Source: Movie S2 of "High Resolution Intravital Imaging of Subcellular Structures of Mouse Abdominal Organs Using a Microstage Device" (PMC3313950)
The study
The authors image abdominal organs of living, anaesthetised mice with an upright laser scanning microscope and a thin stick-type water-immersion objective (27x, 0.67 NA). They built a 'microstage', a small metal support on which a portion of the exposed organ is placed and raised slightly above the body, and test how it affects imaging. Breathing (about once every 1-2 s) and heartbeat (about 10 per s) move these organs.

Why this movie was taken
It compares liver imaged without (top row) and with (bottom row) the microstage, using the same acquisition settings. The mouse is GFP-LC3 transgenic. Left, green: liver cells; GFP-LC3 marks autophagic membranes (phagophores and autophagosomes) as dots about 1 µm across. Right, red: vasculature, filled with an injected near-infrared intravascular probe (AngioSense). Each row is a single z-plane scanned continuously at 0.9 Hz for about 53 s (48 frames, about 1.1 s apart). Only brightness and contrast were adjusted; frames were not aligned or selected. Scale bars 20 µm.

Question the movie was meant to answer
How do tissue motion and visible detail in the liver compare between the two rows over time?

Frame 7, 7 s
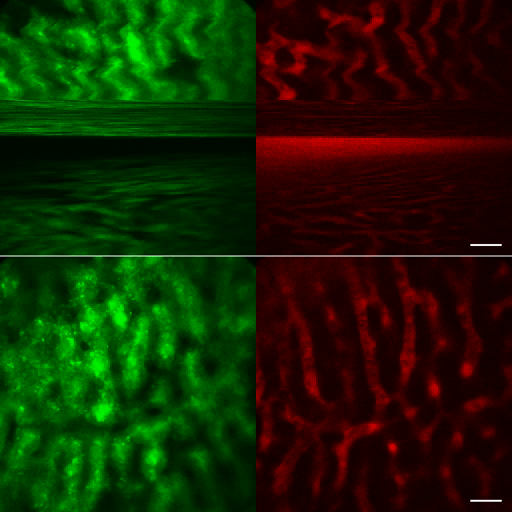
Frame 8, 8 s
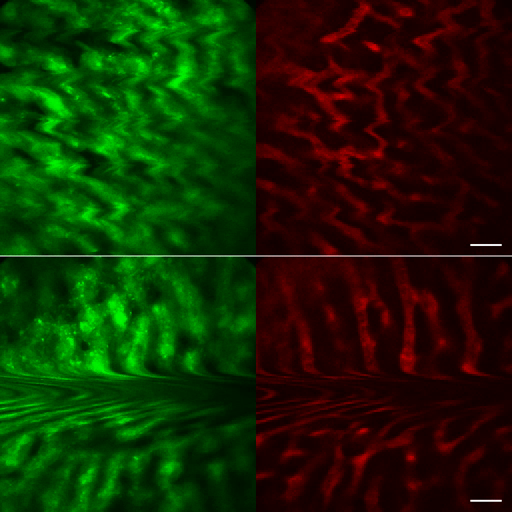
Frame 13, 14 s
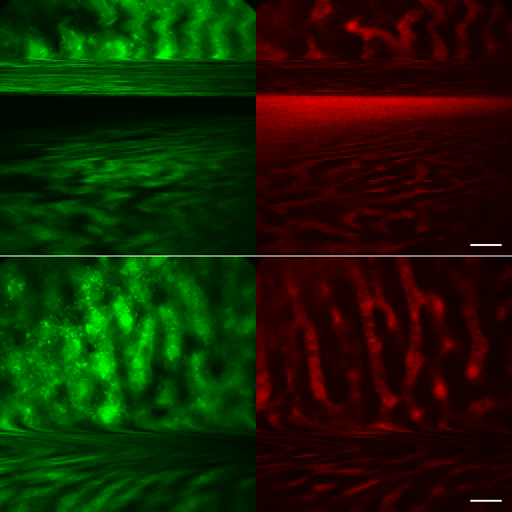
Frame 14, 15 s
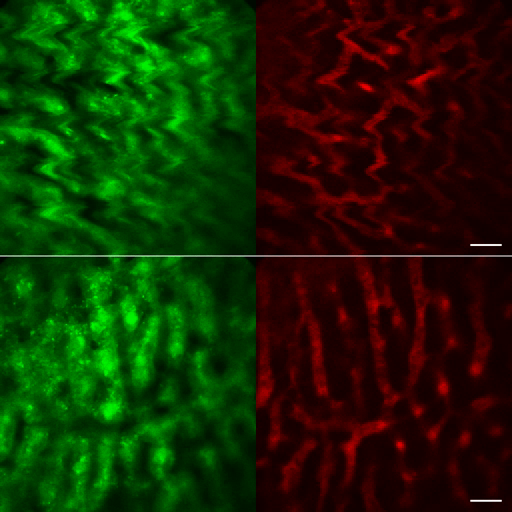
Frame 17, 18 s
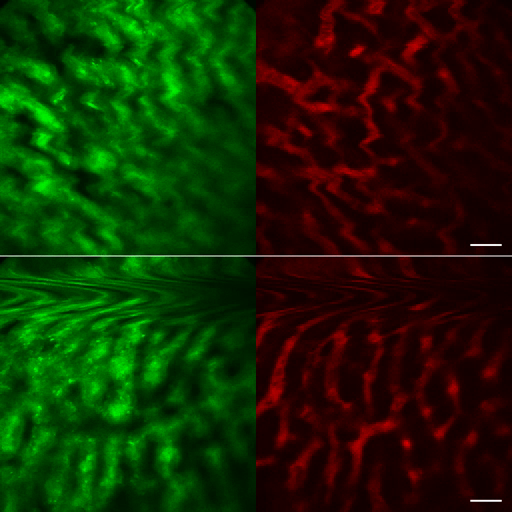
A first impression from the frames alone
Every breath runs the same two-step course: about 0.15 s of sideways shear in focus, then abrupt loss of hepatocytes. Wherever the breath falls in the scan, hepatocytes streak for nearly the same fraction of it (about 14-15% by eye in the frames shown). GFP-LC3 then disappears across the whole width within a line or so, whereas its return is gradual and oblique. A simple elastic push would give a graded, variable loss of focus. One possibility is stick-slip: the lobe surface is held by contact or a fluid film at the narrow stick objective, is dragged sideways, and then detaches. The alternative is a very stereotyped inspiratory stroke with separate sideways and axial phases. The timing and abruptness are seen; adhesion is inference. If adhesion is involved, the microstage may work partly by preventing detachment, not only by damping.

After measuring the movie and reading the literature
Each breath swings unsupported liver out of focus
In nine of nine breaths in one recording, unsupported mouse liver streaks past the microscope for about 0.15 seconds, leaves view within about 0.03 seconds and comes back several times more slowly, most simply because a fast breath carries a tilted organ surface through the focal plane; its sticking to the lens was not tested.

The test that would decide the cause is missing: no pressure trace, side view or raised objective accompanies the movie. What follows is a measured time course and an inferred mechanism, from one recording.

The first reader was right about repeatability. In 8 of 8 breaths with a visible start, the streaked phase lasts 37.2 ± 0.7 rows, about 0.15-0.16 s, wherever it falls in the scan. Exit is much faster than return.

Three corrections matter. First, the loss takes about 6 rows (about 27 ms), not one line, and it is tilted: the left goes first in 9 of 9 breaths, and the right returns first in 7 of 7. The return sweep is about 5 times slower by red and about 9 times by green. Second, tissue is not simply sliding in focus. Mid-streak, both colours fall to 0.54-0.70 of baseline in 9 of 9 breaths and partly recover before the loss, while fine contrast drops threefold. Rows then match at no consistent shift, although still rows match well, so direction cannot be read. Third, as hepatocytes vanish red rises 2.7-3.8-fold in 8 of 8 measurable breaths. Similar red, green-free regions lie beside pancreatic acini in still frames of Movie S1, so this is probably fluid holding leaked probe (inference).

With the microstage, 0 of 11 breaths show black green or a red surge. On average they begin with a similar dip in both colours and then recover. This suggests the same stroke cut short, but green dips vary (minimum 0.41-0.81), so the match holds for the average only. The abrupt loss appears in 0 of 4 other movies opened; only the pancreas movie is a fair test, and there the loss is graded.

The simplest account is a repeatable breath that carries a tilted surface through a shallow focal plane, with slow recoil. A lobe edge sweeping sideways is the main rival; the broad boundary on return, 18-41 rows per third of the field, favours a tilt without excluding a rounded rim. Stick-slip is not supported: rows decorrelate from the start of the streak, so the tissue is not held and then released, and a 200 µm working distance implies a gap under the lens (inference). A fluid film is not excluded.

The paper attributes the streaks to breathing without a time course, and Fig. 1D lacks the black/red band. Methods papers already treat respiratory and axial motion as standard problems. Breaths here come every 5.3-8.5 s, slower than the cited 1-2 s, perhaps from deep anaesthesia (inference).

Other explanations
1. Lobe margin sliding sideways out of the field (about 13%). For: the left/right order fits a moving edge (about 12 mm/s from the lag, inference), and the source cites about 1200 µm of breathing motion. Against: on return each third of the field needs 18-41 rows for red to fall (7 breaths), longer than the 5-16 row lag across the field, so the boundary is broad, like a shallow tilt. Not excluded; a rounded rim would also be broad.
2. Stick-slip or film adhesion (about 7%). For: fast exit, slow return, no exit in 11 of 11 microstage breaths. Against: rows decorrelate from the start of the streak in 8 of 8 visible onsets, so tissue is moving for about 0.15 s rather than held and released; a plane shallow enough to leave the liver with 200 µm working distance implies a gap under the lens (inference). A dragged fluid film is not excluded. The decisive test cannot be run here.
3. Scanner, detector or compression artefact (under 3%). Against: opposite changes in the two channels, at any row, only at breaths, and absent from the microstage row. File smear of about 2 rows makes 27 ms an upper bound.

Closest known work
Nearest: PMC3313950 (source, opened): same data, streaks attributed to breathing; left as new is only the measured time course in one recording.
PMC7187339 (opened, passages; review): disturbances in the imaging and axial planes corrupt frames and are met by restraint or gating. Same kind of artefact; no fast-exit/slow-return profile in the passages read.
PMC6037484 (opened, passages; Galene): pancreas motion through windows, 0.2-2.2 Hz and 5.4 Hz, plus axial compensation; cites about 1 Hz breathing at ~1% isoflurane. No surface crossing in those passages.
PMC10164931 (opened, passages; kidney window, upright microscope): uncompensated breathing prevents direct imaging, fixing the window largely reduces axial shifts. Other organ.
PMC10769950 (search abstract only): 40-45 breaths/min used as deep isoflurane anaesthesia, so about 10/min here is slow.
PMC10423997 (search abstract only): heartbeat-breath coupling in rats; a lead only.

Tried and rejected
(1) Breath onset locked to heartbeat: similar by eye, but R=0.47-0.53, n=7, p=0.14-0.22; one of four variants, n=6, p=0.05. Not claimed.
(2) Speed or direction of sideways motion: no consistent row shift.
(3) Streaks as wider features along the line: width 6-7 vs 5-7 px, unchanged.
(4) Abrupt whole-width loss in other movies: not found.
(5) My first statements that the return was simply 9 times slower and the red rise even: the red channel gives about 5 times, and the red follows field shading. Both corrected.
(6) Exact row time from heart phase: several solutions fit, so absolute times carry about 10% or more uncertainty. The near solutions leave little dead time, which makes hidden breaths between frames unlikely.

